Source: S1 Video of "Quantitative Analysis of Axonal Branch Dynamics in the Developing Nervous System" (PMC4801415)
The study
The authors reanalyse time-lapse recordings of retinal ganglion cell (RGC) axons in the optic tectum of living zebrafish larvae. They trace the axons, match branches between frames by computer, and measure how often branches appear and disappear, with and without tetrodotoxin (TTX), which blocks neural activity.

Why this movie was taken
It is the example of the control condition; a companion movie shows a TTX-injected larva. Controls in the study were injected with carrier medium (E3) only. The larva was immobilised in agarose. Brn3c:GAL4; UAS:mGFP sparsely labels RGC axons with membrane GFP (green). The paper does not identify other green cells that may be in the field. Single panel, oblique dorsal view focused on the optic tectum, anterior to the left. Each frame is a maximum intensity projection of a confocal stack (up to 60 µm deep), 10 min apart; 252 frames cover about 42 h, starting around 2.5 days post fertilisation. Scale bar 100 µm. No clock is printed.

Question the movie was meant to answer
How do labelled axons and their branches behave in the tectum over this period when activity is not blocked?

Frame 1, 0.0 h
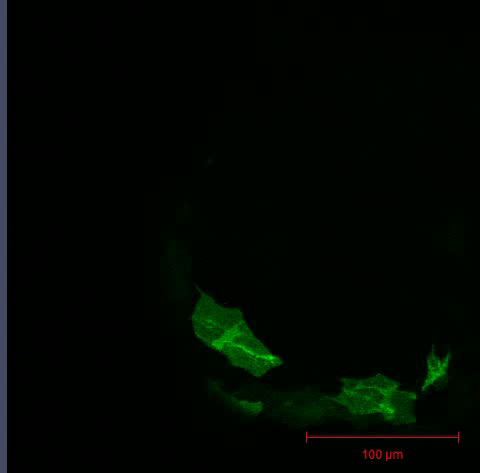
Retinal ganglion cells sit in the eye and send their axons across the midline to the opposite optic tectum, the main visual centre of the larval fish brain. In zebrafish, the first axons reach the tectum at around 2 to 3 days of age. Each growth cone advances into the neuropil, and the axon then builds an arbor by adding many short, actin-rich branches and withdrawing most of them. From other work, the branches that survive tend to be those that form synapses, and firing and competition between neighbours influence which ones do. Here sodium channels are not blocked, so the movie gives the normal rate of branch gain and loss against which TTX can be compared.

At about 2.5 days, no labelled axon can be recognised in the tectal region. The few Brn3c-expressing axons have probably not yet arrived, although very dim or deeper ones could be missed. The membrane GFP instead marks clusters of broad, flat, polygonal cells, each some tens of micrometres across, with brighter lines where their membranes meet. That shape suggests skin epithelium overlying the brain, with off-target reporter expression, and a smaller spiky cell nearby remains unidentified. None of them resembles an axon arbor, so the tectum is effectively a blank field awaiting innervation.

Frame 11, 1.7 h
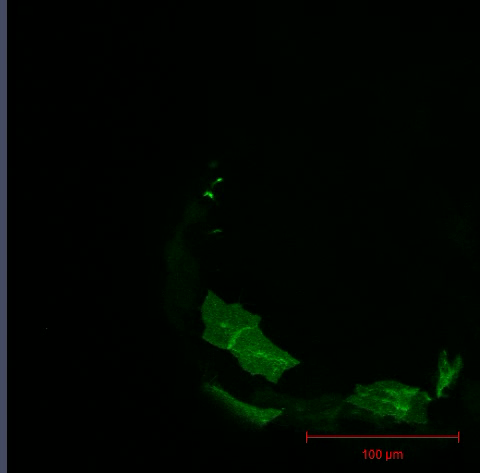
The first labelled retinal axons are probably reaching the tectum now. At its anterior edge, where the optic tract is known to deliver RGC axons, a compact, strongly GFP-positive tip appears about 0.7 h in. By 1.7 h it has become two short, bright processes with tips about 10 µm apart, either one axon forking or two arriving close together. A third, dimmer process lies about 25 µm away and probably belongs to another axon. It is seen first at 1.0-1.2 h, is almost lost at 1.3-1.5 h and is back at 1.7 h, so it is either probing and withdrawing or dipping out of the imaged depth.

Small, bright endings with little visible shaft behind them fit growth cones, whose actin-driven leading edges are rich in membrane, with the shafts still dim or running up from below the imaged volume. Drift could also have lifted existing axons into view, since the putative skin cells shift together by roughly 10 µm. Those cells keep their broad, sheet-like form, which supports their being epithelium. No arbor has formed yet, so branch turnover cannot be assessed.

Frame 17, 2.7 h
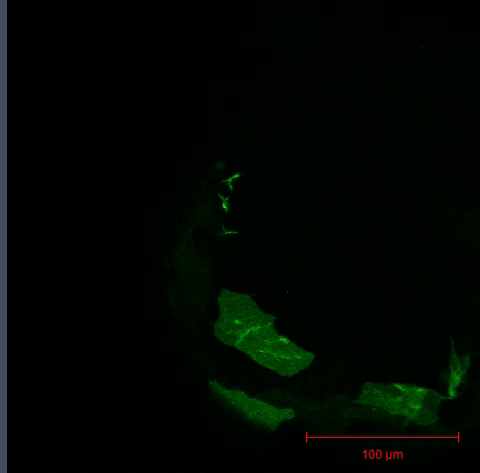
The retinal growth cones are now exploring the edge of the tectum more than they are advancing. The two brightest endings, compact at 1.7 h, have each opened into three or four prongs a few micrometres long. That fits growth cones extending filopodia, actin-bundle protrusions that sample guidance cues and possible partners. Both endings move posteriorly by about 10 µm, but the putative skin cells move similarly, so most of this is drift.

The third process shows that extension is reversible: it lengthens to roughly 15 µm by 2.0-2.2 h, shrinks to a faint stub by 2.3-2.5 h, then reappears brighter and forked at 2.7 h. Extension, retraction and renewed protrusion within half an hour would suit actin-based dynamics, though tilting out of the imaged volume could mimic the shortening. The upper two endings have moved apart and remodel separately, which favours two axons over one fork, although any join could lie deeper. These prongs are not yet an arbor.

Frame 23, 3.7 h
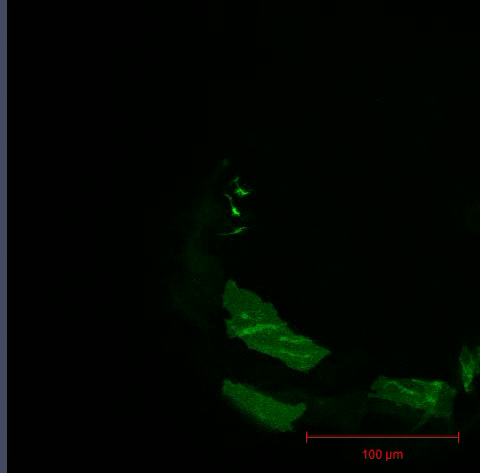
The retinal axons are beginning to show as shafts tipped by growth cones. By 3.7 h the upper two each carry a compact, membrane-rich head on a thinner stalk. The middle one makes this change clearly from about 3.2 h, its prongs giving way to a single dominant end. That would fit microtubules stabilising one protrusion while the others withdraw, although new depth sections could also have exposed the shaft.

The third process is the most changeable: about 15 µm long at 3.0 h, 20-25 µm at 3.2-3.3 h, near 15 µm at 3.5 h, then close to 20 µm again, now with a thicker leading end and a fine tail. This repeats its earlier reversal and supports a cycle of exploration, but the jump at 3.2 h coincides with a tissue shift, so tilt may contribute. The change is also carried by a faint, thin tip, so modest dimming could look like shortening.

Posterior movement of 6–7 µm in the upper two heads is matched by the putative skin cells, so net advance remains unproven. No stable side branches have appeared.

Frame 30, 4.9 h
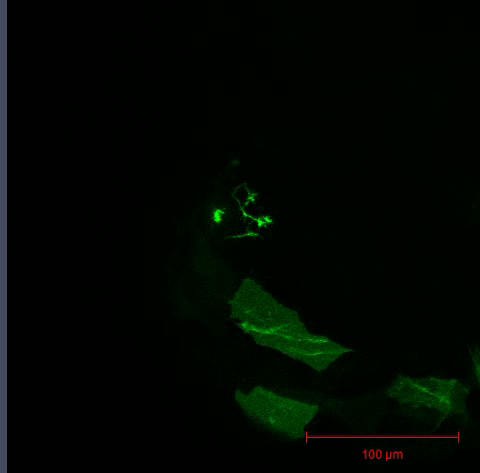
The middle retinal growth cone is now advancing into the tectum. Its head moves about 20 µm posteriorly while the neighbouring endings shift 7-8 µm and the putative skin cells roughly 8-14 µm, so not all of this is drift. The former head position has become a bend in the shaft, whose visible length has doubled from about 12 to 25 µm. This suggests that the axon consolidated behind an actin-rich growth cone, probably as microtubules filled the new segment.

A fine arc now appears to join the upper and middle shafts, weakening my earlier preference for two axons: they may be branches of one, or cross in projection. The third process forks at 4.0 h, then returns to a single main process with little net gain.

Another axon is probably arriving anteriorly. Its ending is a blur at 4.0 h and a compact, spiky growth cone from 4.4 h, as expected if it climbed from deeper tissue, though a focus shift could contribute.

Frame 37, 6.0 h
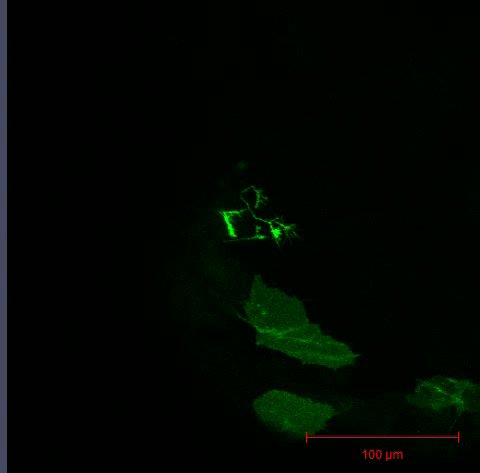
The retinal axons are shifting from simple growth cones to early branching. The middle growth cone splits at 5.0-5.2 h into two blunt, membrane-rich lobes that stay distinct until 5.9 h. At 6.0 h the leading lobe opens into a fan of fine prongs while the other stays compact. The leading edge moves about 17 µm posteriorly while the bend in the shaft moves about 7 µm, leaving roughly 10 µm of extension beyond drift. Splitting followed by splaying fits actin-driven exploration, and a lobe may become a branch if microtubules enter it.

The anterior ending elongates from about 10 to 17 µm, and from 5.4 h a second limb grows at nearly a right angle to roughly 15 µm, meeting or overlapping the middle shaft by 6.0 h. Its continued enlargement supports arrival of another axon, with a fork or early branch, though rising from deeper tissue could contribute. The upper ending becomes a spiky, comb-like process. The arc joining it to the middle shaft persists, strengthening the idea of one branched axon.

The putative skin cells change outline too, making them imperfect drift references.

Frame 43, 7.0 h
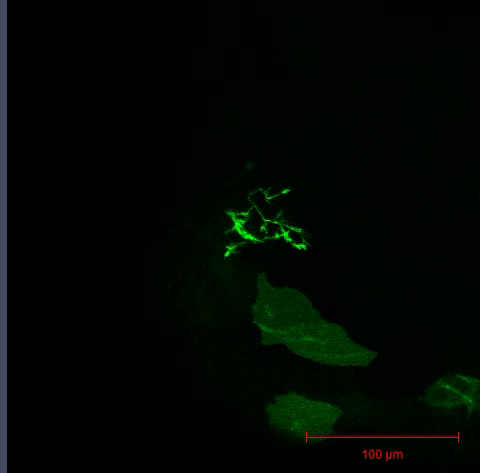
The retinal axons are now selecting among their protrusions: some exploratory prongs are withdrawn while others thicken into longer processes. The upper ending loses its comb form from about 6.5 h and gains one straight process, roughly 15 µm long with a membrane-rich tip, extending about 10 µm beyond local drift. The middle growth cone's two lobes become two limbs: the compact lobe lengthens into a thick, membrane-rich limb from about 6.2 h, while the fan of the other narrows to a few fine, straight processes. Its front barely outpaces drift. The split begun about an hour earlier is therefore being kept, with microtubules probably invading the favoured prongs.

The anterior axon's main limb lengthens from about 15 to 25-30 µm and now meets or overlaps the third process, so their projections are hard to separate. At the third process's anterior end, a bright ending appears by 6.7 h and forks by 7.0 h. That weakens my reading of this end as simply a trailing shaft; it may be a branch growing back, or another axon arriving from below. The new limbs are too young to call stable.

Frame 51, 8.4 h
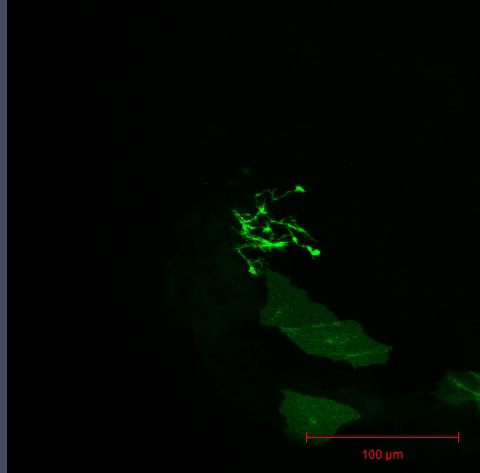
The retinal axons are building overlapping arbors, and their growth cones keep switching between splayed and compact states. The clearest gain is the forked ending noted at 7.0 h: it extends away from the main cluster on a lengthening shaft, reaching roughly 15 µm beyond local drift by 8.4 h. Its tip splays at 7.9-8.2 h and is compact again at 8.4 h, so it behaves like an active growth cone, whether on a branch or a separate axon.

The middle growth cone splays at 7.5-7.9 h, then rounds into a membrane-rich bulb on a thin stalk by 8.2 h, with little net advance. Lost protrusions probably reflect actin disassembly during a pause or early retraction. Its sister limb persists as a straight process, so two limbs have been present since the split at about 5.2 h.

A spiky node appears by 8.2 h where an anterior limb reaches the arc. Contact or overlap at different depths would both fit; neither demonstrates a synapse.

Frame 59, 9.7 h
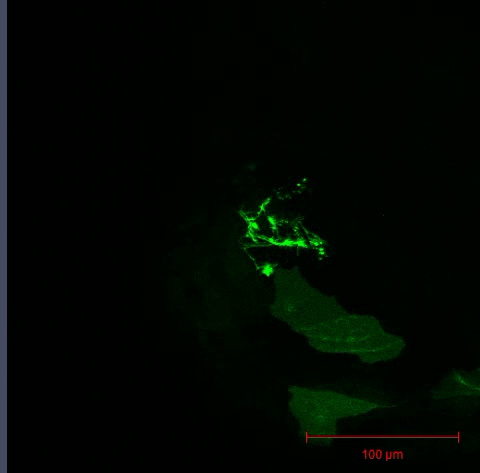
One retinal axon is probably degenerating while its neighbours keep growing. By 8.9 h the upper process and the middle shaft with its bulb-tipped limb are beaded, and from 9.0 h they break into separate GFP-positive spots. This differs from retraction, in which a shaft shortens while staying continuous. From other work, such fragmentation follows a rise in axonal calcium (PMC8973397) and calpain-driven proteolysis (PMC5109185), with breakdown of the cytoskeleton. Injury, death of the retinal cell or light damage could each start it, but the cause is not visible here. Very thin links between beads may be too dim to detect.

That the upper and middle shafts fail together strengthens the idea that they belong to one axon. The middle bulb, which I read as a pause at 8.4 h, was more likely an early swelling. The straight limb I took for its sister does not bead: it stays continuous beside the spots and spreads a fan of filopodia at 9.5 h. It therefore probably belongs to a surviving axon that only overlapped the dying one.

Other nearby processes also stay continuous, which argues against focus loss. The forked ending puts out filopodia until about 9.5 h, then rounds up; the third process lengthens slightly beyond drift, and an anterior limb extends toward the fragments by 9.7 h.

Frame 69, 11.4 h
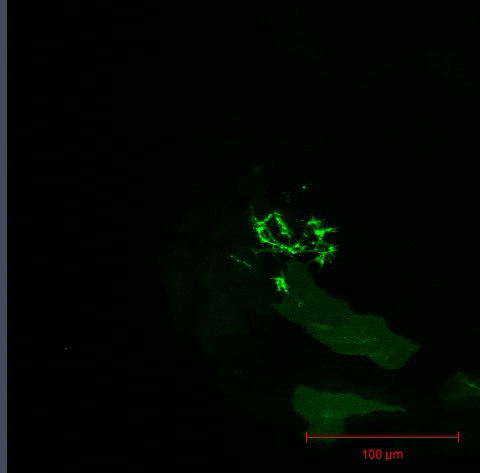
The degenerating axon's remains are being cleared while the surviving retinal arbors keep remodelling. The upper fragments fade from a scatter to one or two clear spots by 10.9 h, and the posterior beads mostly disappear by 11.4 h. This supports degeneration over retraction; microglia or other phagocytes probably remove the debris, but they are unlabelled here.

At the posterior end, fine processes thicken from about 10.0 h into a dense tuft, which resolves by 11.4 h into two spiky endings with filopodia, with little net advance beyond drift. One branch from this end shows rapid turnover: fine filopodia appear by 10.5 h, a single thicker branch replaces them by 10.9 h and arcs toward the forked ending at 11.0 h, and by 11.2 h the arc has gone, leaving a short stub.

The forked ending's shaft dims from 10.9 h and can no longer be followed, perhaps because it thinned or sank out of the volume. Its growth cone stays intact and splits into prongs, so it does not look to be fragmenting. Farther anteriorly, a faint spot at 10.9 h becomes a process about 15 µm long, probably another axon or branch arriving or rising from depth.

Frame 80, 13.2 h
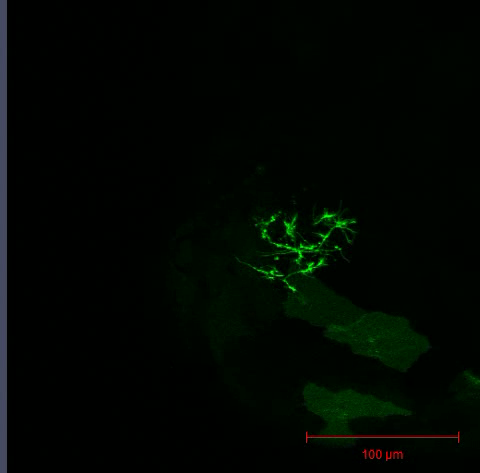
The surviving retinal axons are reallocating growth between branches, with some limbs extending while neighbouring ones thin. The forked ending shows this best: a limb emerges from behind its growth cone by 12.0 h, gains a membrane-rich, splaying tip by 12.5 h, and reaches 25-30 µm by 13.2 h. Meanwhile the original bulky growth cone dwindles to a slender process. Microtubules and membrane were probably redirected into the new limb, although an old shaft rising from depth could contribute. This activity also confirms that the ending survived losing its visible shaft.

The anterior newcomer roughly doubles to about 30 µm, its front advancing some 10 µm beyond drift to meet or overlap the forked ending.

At the posterior end, the upper limb straightens into a shaft tipped with filopodia, whereas the lower ending thins into fine processes. The anterior loop thickens, opens, and by 13.0-13.2 h part of it is beaded; varicosities or early damage would both fit. Clearance of the dead axon is nearly but not quite complete: its upper debris fades to barely visible specks, while a bright bead, probably debris, stays beside the posterior end.

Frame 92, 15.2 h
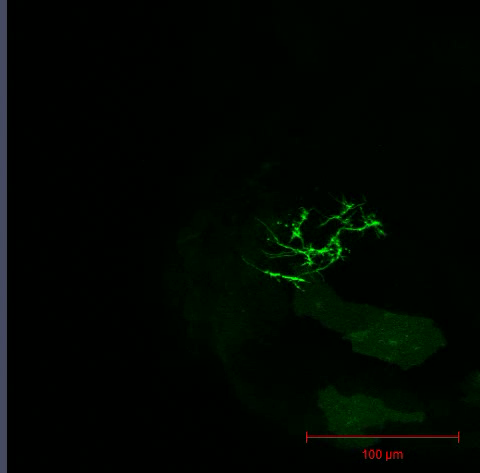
The surviving retinal arbors are pruning one region while growing in others. The beaded part of the anterior loop breaks into separate spots by 13.9-14.2 h, and only a few remain at 15.2 h, so local degeneration now looks likelier than varicosities. The loss stays confined: a smooth shaft runs through the same place, and its fine anterior end, faint from about 13.4 h, stands out once the beads clear. The loop already had a short tail on this side, so the shaft was probably there before and is being uncovered rather than growing out. Either a branch is being dismantled without killing its axon, or one of two overlapping axons is dying beside the other.

At the posterior end, the growth cone rounds up at 13.9 h, splays filopodia at 14.2-14.6 h, then lengthens, its tip finishing roughly 10 µm beyond drift. The pause evidently did not commit it to retraction.

The forked ending's long limb splays until about 13.9 h, reaches the posterior cluster by 14.2 h, and then thins to a smooth arc. Meanwhile, the anterior newcomer sprouts short side branches and loses most of them by 15.2 h as its shaft thickens, probably by microtubule consolidation.

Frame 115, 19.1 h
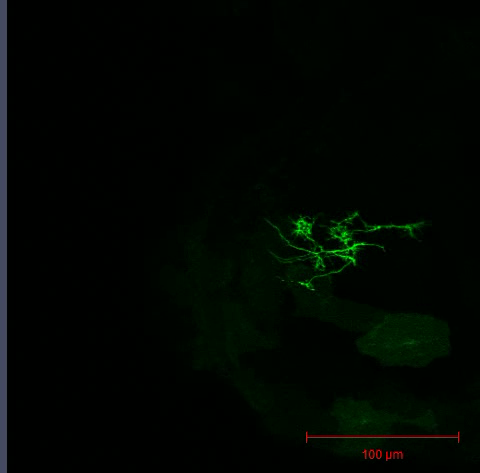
Another stretch of labelled axon has degenerated while neighbouring arbors keep growing. The anterior newcomer's thick shaft is cut into bright segments by 15.9-16.6 h and into beads by 17.1-17.7 h, leaving a few faint spots at 19.1 h. What I called consolidation at 15.2 h was therefore probably swelling before breakdown. The arc toward the posterior cluster stays continuous and ends in a small splayed tip, so either only part of one axon died or a separate, overlapping one did.

The posterior growth cone curls back slightly by 16.6 h, then straightens and advances, finishing about 20-25 µm beyond drift, so the withdrawal was temporary. Nearer its base, and at the dorsal end of the anterior limb, short branches thicken into two compact tufts. Local actin-driven branching probably builds them, and such tufts could favour synapse formation, though no synapses are labelled. A smooth process of roughly 20 µm also appears from the cluster between 18.4 and 19.1 h.

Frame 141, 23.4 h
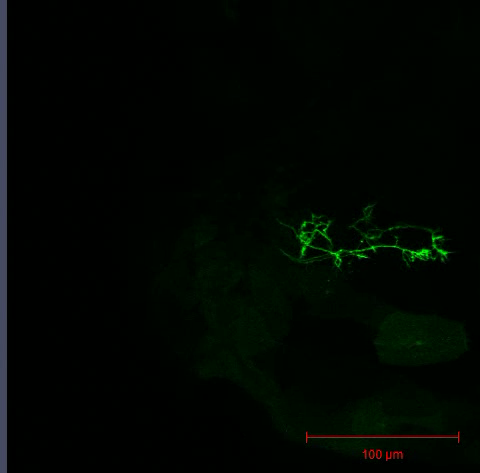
The surviving retinal arbor is shifting its growth to the posterior tectum while dismantling branches nearer its base. The smooth process that emerged by 19.1 h acquires a thick growth cone by 19.7 h and splays by 21.3 h, its front moving roughly 20 µm beyond the drift of the putative skin cells. Its shaft then thickens, and short side branches build a dense brush behind the tip, probably as microtubules and membrane supply are directed there. The older posterior growth cone gains little net length but turns toward this newcomer. The two meet or overlap by about 22.1 h, and by 23.4 h the older one's prongs already reach beyond the brush.

Meanwhile the middle tuft largely disappears by 21.9 h, leaving a few thin branches, so tuft formation did not guarantee stability. The anterior tuft opens into a looser lattice of longer branches.

The arc that looked like a survivor at 19.1 h stays continuous until 20.6 h, breaks into spots by 21.3 h and is almost gone by 23.4 h. This delayed loss suggests that the earlier degeneration spread along a connected branch, although independent death of the arc would also fit.

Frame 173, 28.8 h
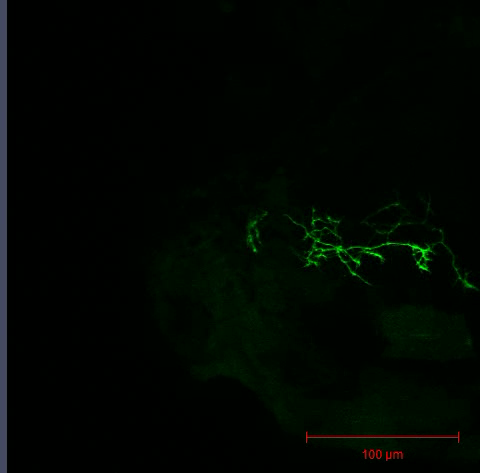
The retinal arbors are still growing, but the lead has passed from the brush-tipped axon to the older posterior growth cone. The latter has slipped past the brush by 24-25 h and runs posteriorly and away from it, finishing about 30 µm beyond its 23.4 h position with a splayed tip; the putative skin cells drift only 5 µm or so. From about 27.5 h its filopodia reach the edge of the imaged field, so this gain may be a minimum. Their meeting therefore neither stopped it nor made it withdraw. The brush stays put and by 28.8 h is reduced to a few thicker branches, consistent with a stalled growth cone pruning its protrusions.

Branching also resumes near the base, so the one-way shift to the posterior tectum I described at 23.4 h was too simple. A limb there grows in pulses: it reaches about 26 µm by 27.6 h, is back to under 20 µm ten minutes later, and is near 30 µm at 28.8 h. The anterior lattice survives but is remodelled. The thin dorsal branches lengthen while their shaft dims without fragmenting.

Farther anteriorly, a spot that is clear at 26.1 h is joined by a second at 26.4 h. Both lengthen and merge in projection into a curved, patchy structure about 25 µm long. Steady brightening suggests one or two new axons arriving or rising from depth rather than debris, though their origin is unseen.

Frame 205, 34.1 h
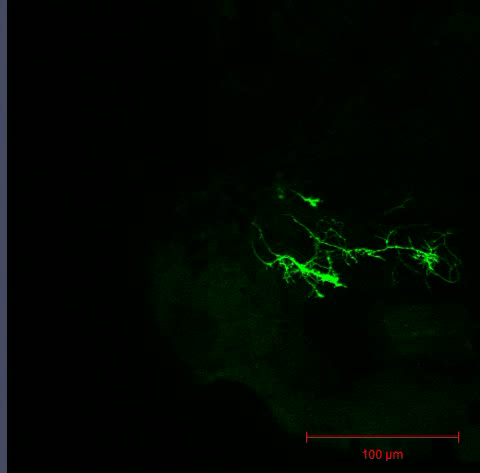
New retinal axons are still innervating the tectum while the older arbor redistributes its branches. The patchy structure seen anteriorly at 28.8 h was an axon, or two running together: by 29.6 h it carries a bright growth cone trailed by two thin shafts. Its front advances roughly 35 µm by 32.3 h, well beyond drift, then slows. Side branches multiply behind it, probably as microtubules stabilise the shaft and actin drives new protrusions. Dorsally, a spot that brightens from 30.6 h is joined by 33.0 h by a short process, then a splayed head, probably another arrival.

The older posterior growth cone's lead was temporary. By 30.3 h it turns back, and its dim shaft loops toward the brush by 34.1 h. Local cues could steer this turn, but none are labelled. The brush, which I called stalled, branches again into a dense tuft.

The basal limb that reached about 30 µm at 28.8 h shortens by 29.6 h, showing how briefly gains can last. The thin dorsal branches fade to short segments; degeneration, retraction or sinking would each fit.

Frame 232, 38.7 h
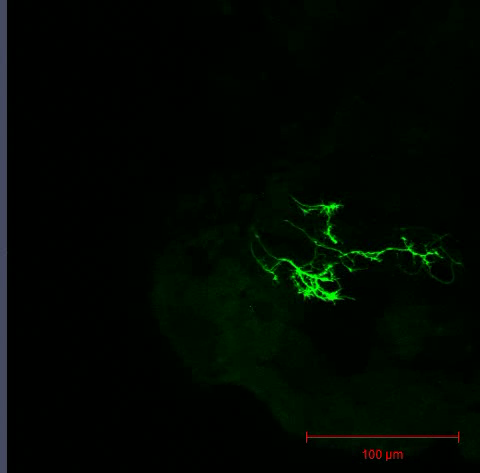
The newer retinal axons are now building arbors while the older axon sheds fine branches. The anterior newcomer stops advancing as one thick front. From 35.6 h, branches multiply beside and beyond it, forming a compact basket about 30 µm across by 36.5 h that keeps its place while its twigs rearrange. This fits terminal arborization, with microtubules probably stabilising the main branches and actin driving turnover at the twigs; synapses are not labelled.

The dorsal ending turns sharply toward the older axon by 34.8 h and extends a limb of 25-30 µm by 37.1 h, supporting its identity as a newly arrived axon. Its tip meets or overlaps the older axon, then withdraws roughly 5 µm, while its bend sprouts a spiky tuft. Any contact was therefore not a lasting anchor.

The older axon loses its branches in steps. The dorsal segments and the upper part of the lattice are almost gone by 36.5 h; the part next to the basket persists past 37.5 h and is down to one clear fine link and a few faint twigs by 38.7 h. Its posterior brush thins to fewer, longer branches. Its main shaft and posterior loop stay continuous, favouring selective pruning over degeneration, though fine branches could also have sunk out of view.

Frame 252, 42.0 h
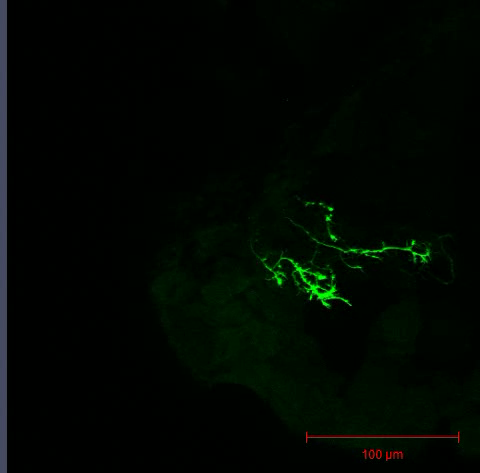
Another stretch of labelled axon is probably degenerating while the neighbouring arbors stay alive and keep remodelling. The dorsal newcomer loses its spiky tuft by 39.7 h, leaving a smooth shaft with swellings at its bend and tip. It beads by 40.3-40.8 h, and by 42.0 h its proximal part and bend are broken into spots while the outer part of the limb is still joined. The withdrawal I noted at 38.7 h may have been an early sign of decline. The swelling-then-fragmentation sequence matches the earlier losses, though its trigger is still not visible.

One of the two thin shafts feeding the anterior basket swells at 39.8-40.2 h, breaks into spots by 40.7 h and is almost gone by 42.0 h. The other persists, dimmer, still joined to the basket by a short cross-link, and its side tuft enlarges. The basket loosens and a few beads appear in its upper part, but a lower limb lengthens, so part of it may be failing while the rest grows.

The older axon's shaft stays continuous. Its posterior branches gather into a compact tuft and its loop fades, fitting continued pruning. Unblocked activity thus accompanies both rapid branch turnover and occasional axon loss here.

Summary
Retinal ganglion cell axons innervate the tectum by advancing with actin-rich growth cones, then adding many branches and keeping few. At 0 h no labelled axon was recognisable, only broad cells that are probably skin. Growth cones appeared from about 0.7 h, and shafts and early branches formed by 4-7 h, one of them by growth cone splitting at about 5.2 h. From 8.9 h one axon beaded and fragmented, and most of its debris was gone by 11.4 h. Neighbouring axons survived, built short-lived tufts and extended posteriorly, reaching a long two-limbed arbor by 23.4 h despite further fragmentation between 13.9 and 21.3 h. The leading growth cones met at about 22 h; the older one then overtook the other and turned back by 30.3 h. A new anterior axon, or two together, arrived from about 26 h and formed a compact basket by 36.5 h, while the older arbor shed fine branches. By 42.0 h a dorsal newcomer was partly in fragments, but the older main shaft remained continuous. Microtubules probably stabilised such shafts while actin drove twig turnover; neither was labelled.

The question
Without activity block, retinal axons enter, pause, advance and turn, while their branches appear and vanish continually. One branch came and went within about an hour (10.5-11.2 h), another lost and regained about 10 µm within an hour (27.6-28.8 h), and whole tufts were lost within hours (19.1-21.9 h), whereas a main shaft visible at 23.4 h remained at 42.0 h. Growth is therefore exploratory and selective, although several axons or limbs also degenerated.

The movie answers the question clearly in qualitative terms but only partly in quantity. Projection overlap, drift and depth changes blur axon identities, and rates need tracing. One larva cannot show what activity contributes. The companion TTX larva also builds branched arbors, and one of its limbs breaks into beads between about 17 and 24 h, so neither arbor growth nor axon loss is peculiar to this control; comparing rates needs tracing in replicate larvae of both kinds.

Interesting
1. Axon segments fragment beside intact neighbours (8.9-9.7, 13.9-21.3 and 40-42 h). This could be developmental elimination, death of the retinal cell or light damage. I am fairly confident of degeneration, not of its cause. Image the parent cell bodies, vary the light dose, and express the Wallerian-degeneration blocker WldS. In zebrafish sensory neurons stressed by α-synuclein, WldS delayed axon loss without preventing cell death (PMC4007408), so its effect should be read together with the fate of the cell body.

2. Growth cones meet or overlap without stopping: the older one reaches the brush at about 22 h, is past it by 24-25 h, then turns back by 30.3 h. This could mean weak mutual repulsion, with the turn set by local cues. Confidence is moderate, because they may lie at different depths. Label the axons in two colours, examine the stacks and ablate one axon.

3. The putative skin cells dim about fivefold between 0 and 23.4 h and are barely recognisable at 42.0 h, while the axons stay bright and the faint surrounding tissue does not dim overall. That argues against a general loss of light, but reporter shutdown, cell shedding, bleaching of old GFP or drift could explain it. I am sure of the dimming but not of the cause or identity. Use a periderm marker, a wider field and unilluminated siblings.

